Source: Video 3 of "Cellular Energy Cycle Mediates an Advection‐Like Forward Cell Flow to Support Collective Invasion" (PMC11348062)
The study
The authors grow tumour spheroids and organoids in 3D collagen, where cells invade as multicellular strands, and ask how cell cycle phase, cellular energy and migration are related.

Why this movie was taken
To follow cells within invading strands, along with their divisions. It shows part of a spheroid of MDA-MB-231 human breast cancer cells, with no drug treatment mentioned, expressing the CycleTrak cell cycle indicator. White nuclei are in G1/G0; cyan nuclei are in S/G2/M. The fluorescence is overlaid on the bright-field channel (grey). Some identifiable divisions are marked with red circles added by the authors. Single panel, confocal time-lapse; the printed clock runs from 0 to 840 min over 43 frames, about 20 min apart. Scale bar 100 µm.

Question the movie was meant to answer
How do cells in the strands move, relative to the strand tip, in the time leading up to their division?

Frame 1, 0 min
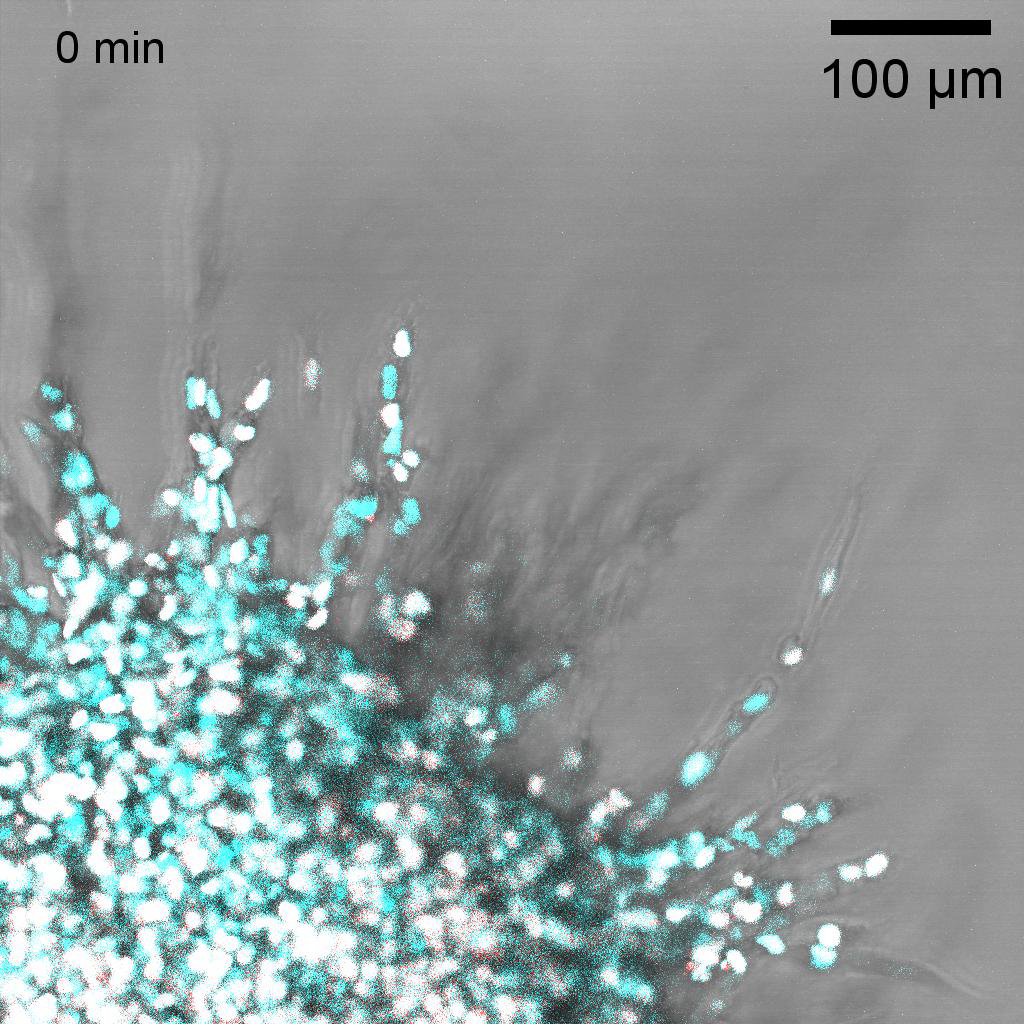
MDA-MB-231 cells are leaving a packed spheroid and invading the surrounding collagen as multicellular strands. In such strands, a leader typically pulls on the fibres and opens a path, partly by proteolysis, and followers use that track. The leader's work is thought to be energetically costly, and cells can exchange places, so a cell's rank in the strand need not be fixed. Meanwhile each cell runs its own cycle. CycleTrak reports this through a G1 marker that is typically degraded as S phase begins, so each nucleus shows G1/G0 or S/G2/M. The experiment asks whether cells approaching division hold their place, advance or fall back relative to the tip.

Invasion is already well under way at time zero. Several strands radiate from the margin, and the long one on the spheroid's flank is nearly single file, with elongated nuclei and a thin process or track reaching well beyond its first nucleus. Cycle phases are mixed along the strands: G1/G0 and S/G2/M nuclei sit next to each other, so neighbours are not synchronised. A G1/G0 nucleus leads one of the upper strands, but one frame cannot show a rule. Dense, overlapping nuclei make phase proportions in the core unreliable. No division is marked yet.

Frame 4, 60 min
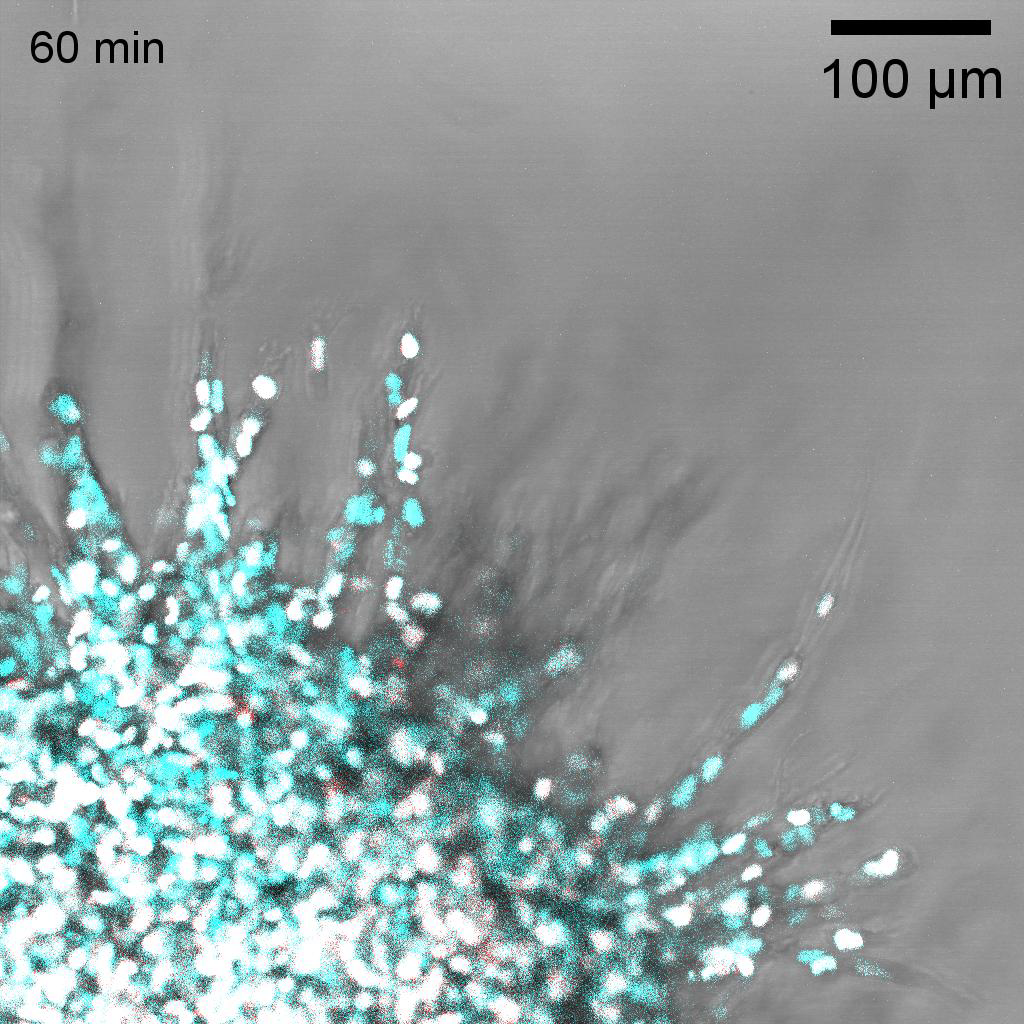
The strands are not advancing in concert: over this hour neighbouring tips do different things, as expected if each strand balances protrusion, adhesion and contraction locally. In the long flank strand, the first two nuclei slip back toward the spheroid by roughly 10-15 µm, while the thin extension ahead of them stays stretched into the collagen. Their retreat is probably cell-body retraction or nuclear repositioning along an existing track, since other strands hold place or advance, which argues against drift of the whole field.

At the lower flank, a G1/G0 cell pulls ahead of its S/G2/M neighbour, yet an S/G2/M cell also advances at a nearby tip, so phase alone does not dictate progress here. The leader of the long upper strand stays in G1/G0 and barely moves.

Behind the flank strand's front, extra S/G2/M nuclei become resolvable; division or separation of overlapping neighbours could explain them. No division is marked.

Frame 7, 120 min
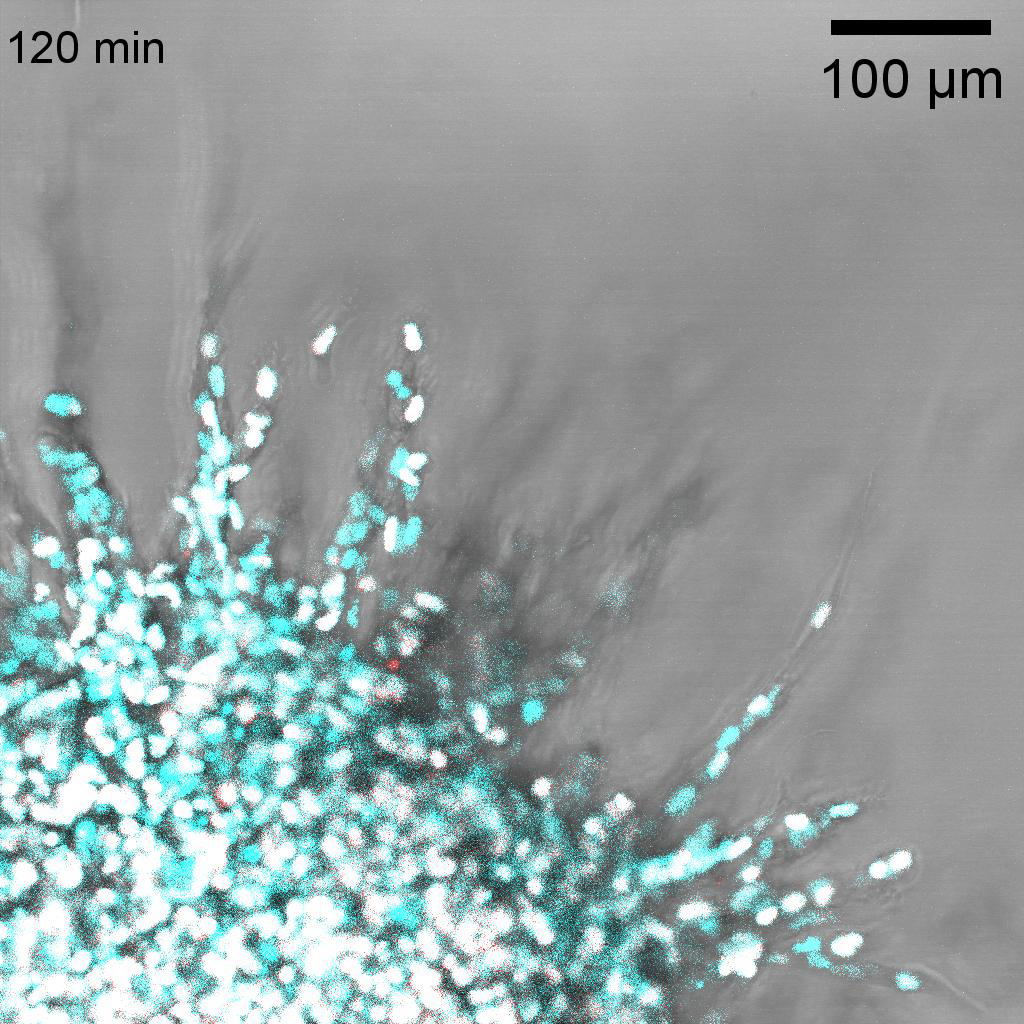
Cells are changing their spacing and rank within strands rather than marching outward as fixed columns. In the long upper strand, a G1/G0 cell near the base climbs steadily by roughly 40 µm, while the S/G2/M nucleus ahead slips back by about 10-15 µm, leaving the two side by side. The follower is probably exploiting an already opened track; the retreat fits weaker forward traction, or being passed in a narrow channel.

The lowest flank strand shows overtaking most clearly. A follower whose nucleus carries both the G1 marker and S/G2/M-like signal draws level with the faint front nucleus by 100 min. It is about 50 µm further out than at 80 min when it leads at 120 min, while the faint nucleus is left behind. Its mixed signal suggests a cell near S-phase entry, though overlap with the faint nucleus blurs this. In the strand nearer the middle of the upper margin, a G1/G0 nucleus also moves from beside an S/G2/M neighbour to the front.

The flank strand keeps withdrawing: its first nucleus slips only slightly, but the second falls back about 25-30 µm, suggesting local cell retraction. No division is marked, so these shifts cannot yet be timed to mitosis.

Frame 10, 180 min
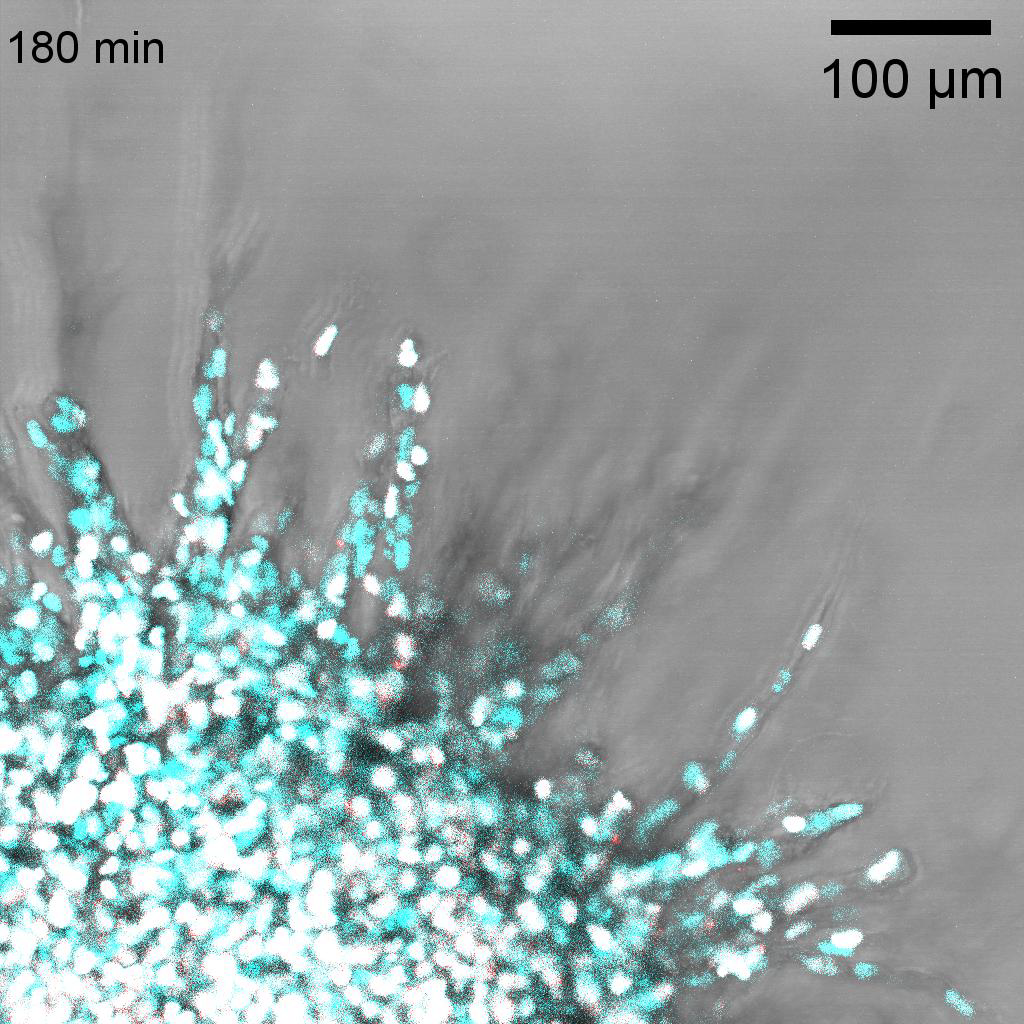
The cell that took the front of the lowest flank strand keeps invading: it advances steadily by roughly 35 µm and opens a gap behind it, so the overtaking was not a brief shuffle. Its nucleus now looks mostly S/G2/M, with less G1 marker than when it was still a follower. That fits S-phase entry during migration, although the whole nucleus is also dimmer, so focus may contribute. S-phase entry or S/G2/M is therefore compatible with leading, though neither shows how near mitosis the cell is.

Elsewhere, leaders give ground. The G1/G0 leader of the long upper strand slips back about 10 µm while a G1/G0 follower closes in, compressing the front. The long flank strand's G1/G0 leader also retreats by 10-15 µm; behind it, an S/G2/M nucleus separates from its G1/G0 neighbour as that neighbour falls back. Uneven traction and retraction probably drive these changes.

At the middle upper strand, the G1/G0 signal fades at the tip and a dim S/G2/M signal appears slightly ahead. S-phase entry is possible, but so is focus or cell exchange. No division is marked.

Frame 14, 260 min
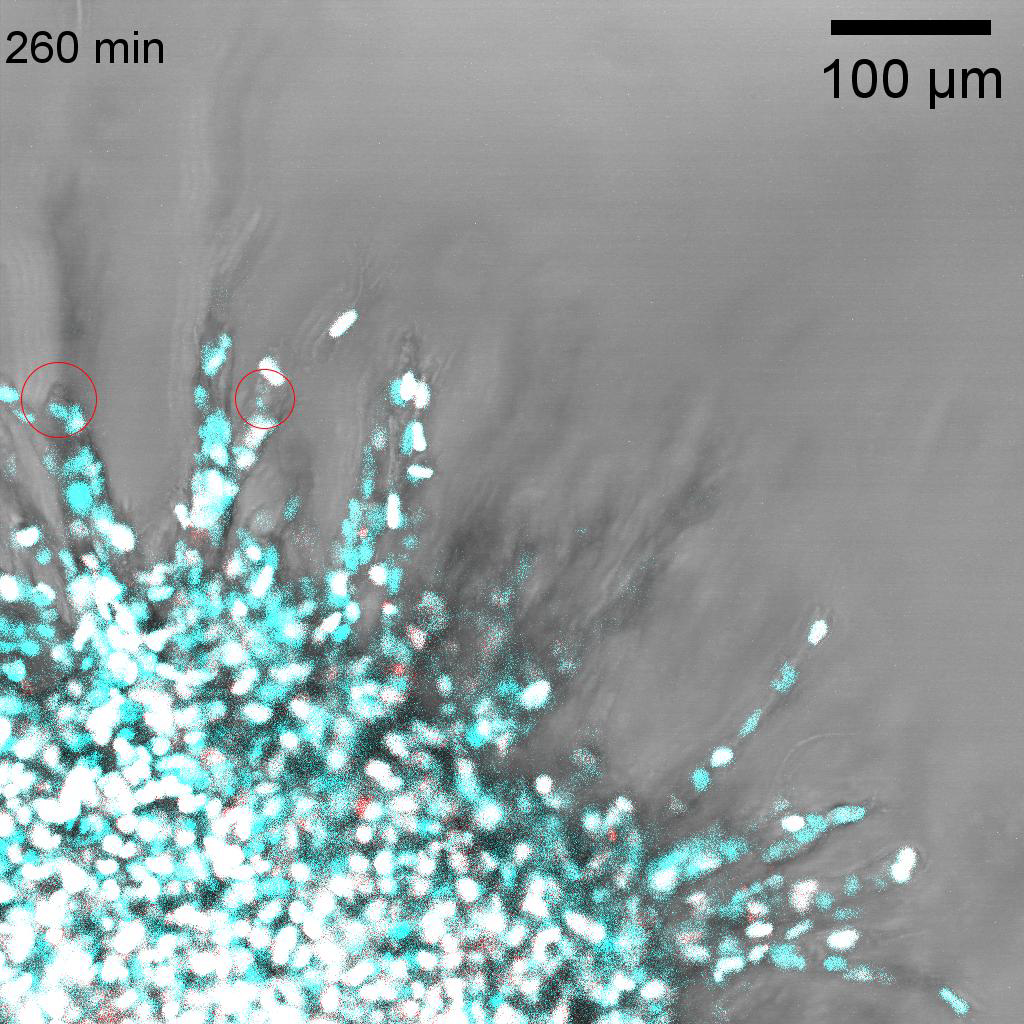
Two cells at or just behind strand tips are now dividing, so division can occur at the invasive front and not only in the core. The authors' circles, first present at 240 min, mark one division at the tip of the leftmost large strand and one just behind a G1/G0 leader. Sister nuclei cannot be assigned confidently. The leftmost tip was already occupied by S/G2/M nuclei at 180 min, so at least one division fits a cell near the tip beforehand, though two cases set no rule. Mitotic rounding usually weakens matrix grip.

Meanwhile, the long flank strand's G1/G0 leader advances about 25 µm by 220 min, then loses most of it by 240 min. This revises the idea of continuous withdrawal: it is probably cycling between traction and retraction. In the long upper strand, the G1/G0 leader falls back about 20 µm, level with its followers. A separate G1/G0 cell advances about 15 µm, while the lowest flank S/G2/M leader stalls.

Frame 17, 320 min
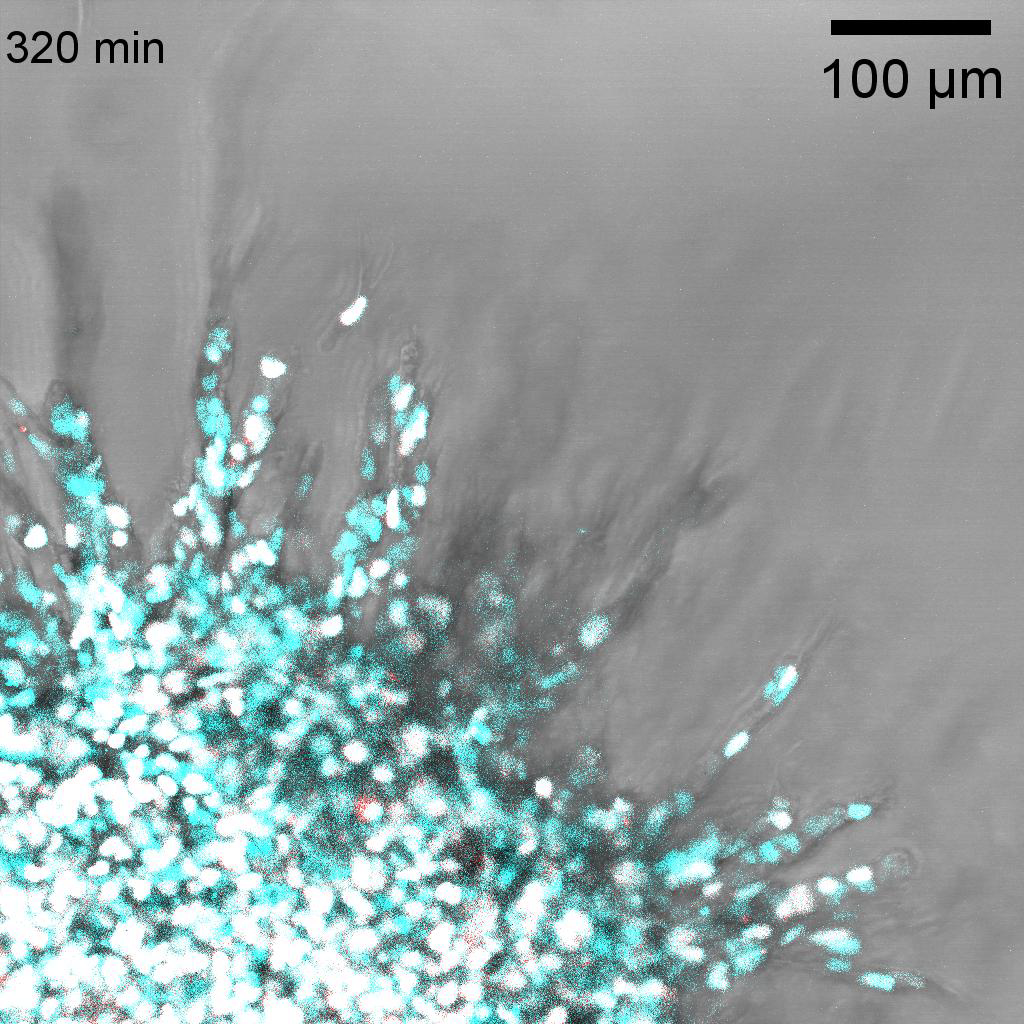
The division at the leftmost tip reaches chromosome separation: at 280 min two small compact nuclei with S/G2/M signal lie about 10-12 µm apart inside its circle, where there had been one. The mother was already at the front and had, if anything, slipped back slightly, so this division was not preceded by a clear advance. The other circle also holds small dim nuclei, but they are too faint to pair. By 300 min the left pair merges with neighbouring nuclei and cannot be followed.

Retreat now dominates the flank strands. The lowest strand's S/G2/M leader falls back about 45 µm, mostly by 300 min. The G1/G0 leaders of the long strand and the strand between them retreat about 35 and 25 µm, so both phases lose ground. In the long strand, the process stays extended while the leader slides onto its S/G2/M follower. The cell body is probably releasing its hold while the collagen track persists.

In contrast, a G1/G0 cell that drops back to the middle margin by 280 min surges outward about 60 µm in 40 min, probably along existing tracks. It dims as it goes, so it may be leaving focus.

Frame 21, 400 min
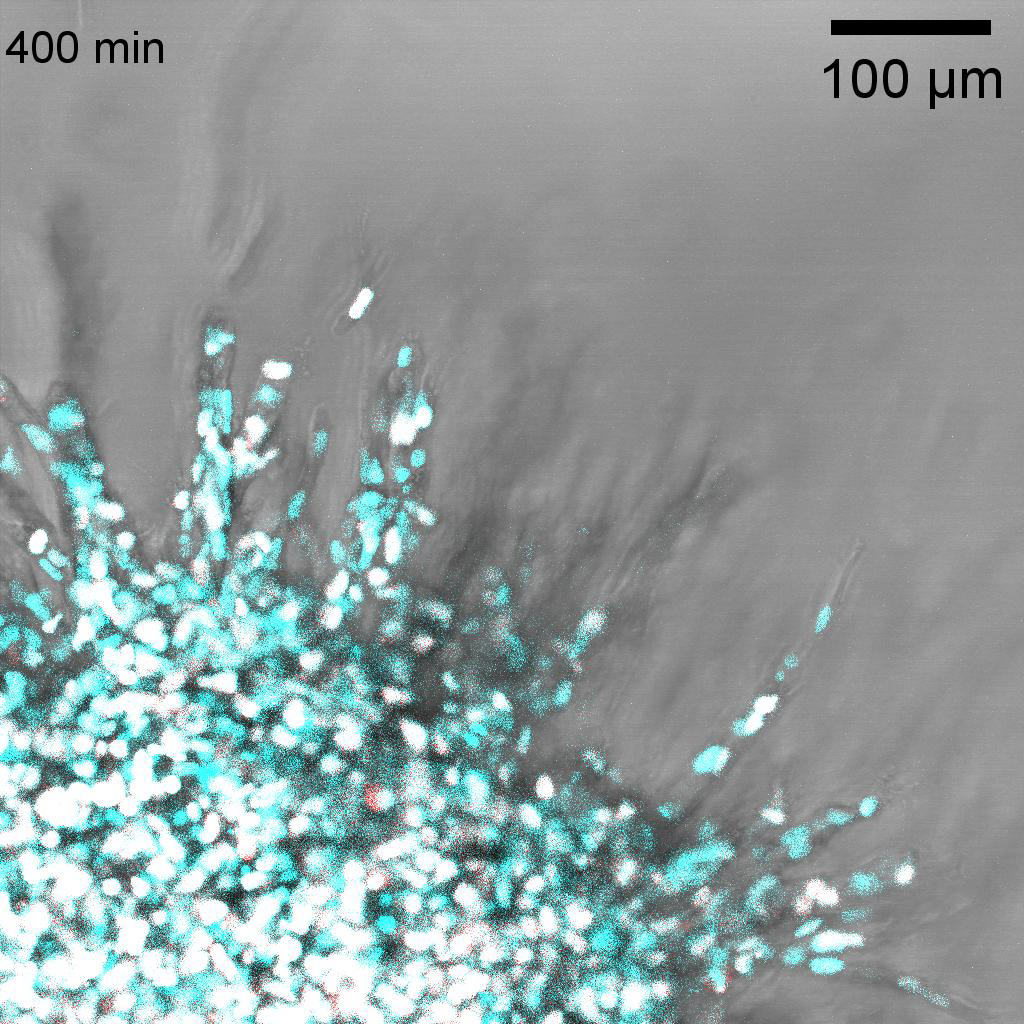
Several S/G2/M cells now move forward, and some take the front, reversing the retreat on one flank. In the long flank strand, the leader exchange is fairly clear: by 340 min the old G1/G0 leader has slid roughly 50 µm back beside another G1/G0 nucleus, and an S/G2/M nucleus is left at the tip. That nucleus then travels about 45 µm, mostly by 380 min, while the process ahead of it lengthens. This is probably real protrusion with the cell body following, not just nuclear sliding along an old track. So abrupt a swap, with two G1/G0 nuclei now side by side, argues against S-phase entry by the old leader. Near the base of the same strand, a bright S/G2/M follower climbs about 30 µm.

In the upper strand nearest the flank, an S/G2/M nucleus creeps about 15-20 µm to the front, and another advances about 25 µm in a thin neighbouring strand. Phase is still not decisive: in the lowest strand, the bright S/G2/M cell falls back about 35 µm, leaving a dim nucleus ahead, while detached and leading upper G1/G0 cells barely move. No division is marked, so these advances cannot yet be called premitotic.

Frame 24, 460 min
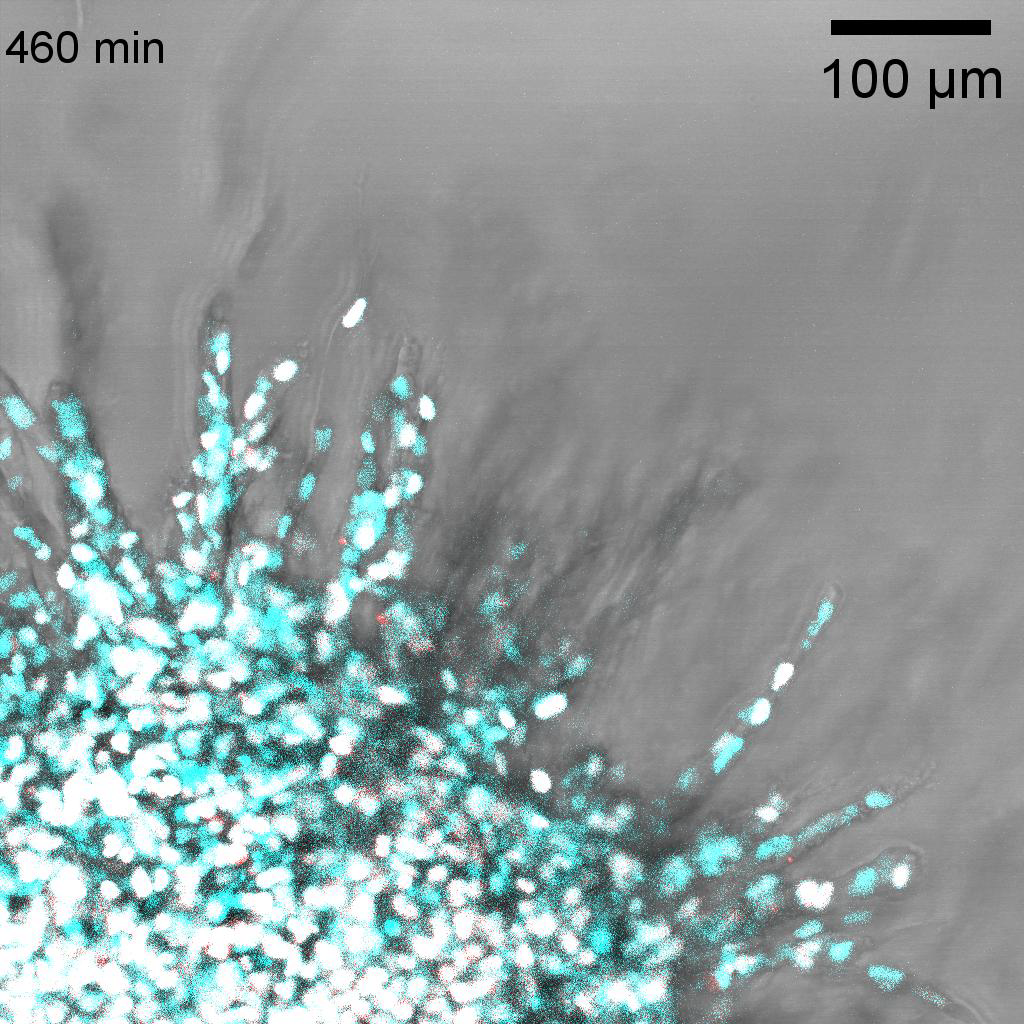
Followers are catching up as leaders lose hold, so strands shorten at the front without withdrawing as a whole. In the long flank strand, a G1/G0 follower climbs about 25 µm by 440 min and then stops. The S/G2/M leader's nucleus barely shifts, but its process retracts about 30 µm, mostly after 440 min. The protrusion seen at 400 min was therefore short-lived, and the leader has probably lost grip at its front.

The largest retreat is by a G1/G0 cell beyond the middle margin, which falls back about 60 µm, mostly by 440 min. It brightens on the way, probably by coming into focus, and may be the cell that surged out earlier.

In the rightmost upper strand, the S/G2/M leader slips back about 18 µm after 440 min, while its process or track remains ahead. Yet an S/G2/M cell in the lowest strand probably regains about 35 µm. Both phases still move both ways, and with no division marked, none of this can be timed to mitosis.

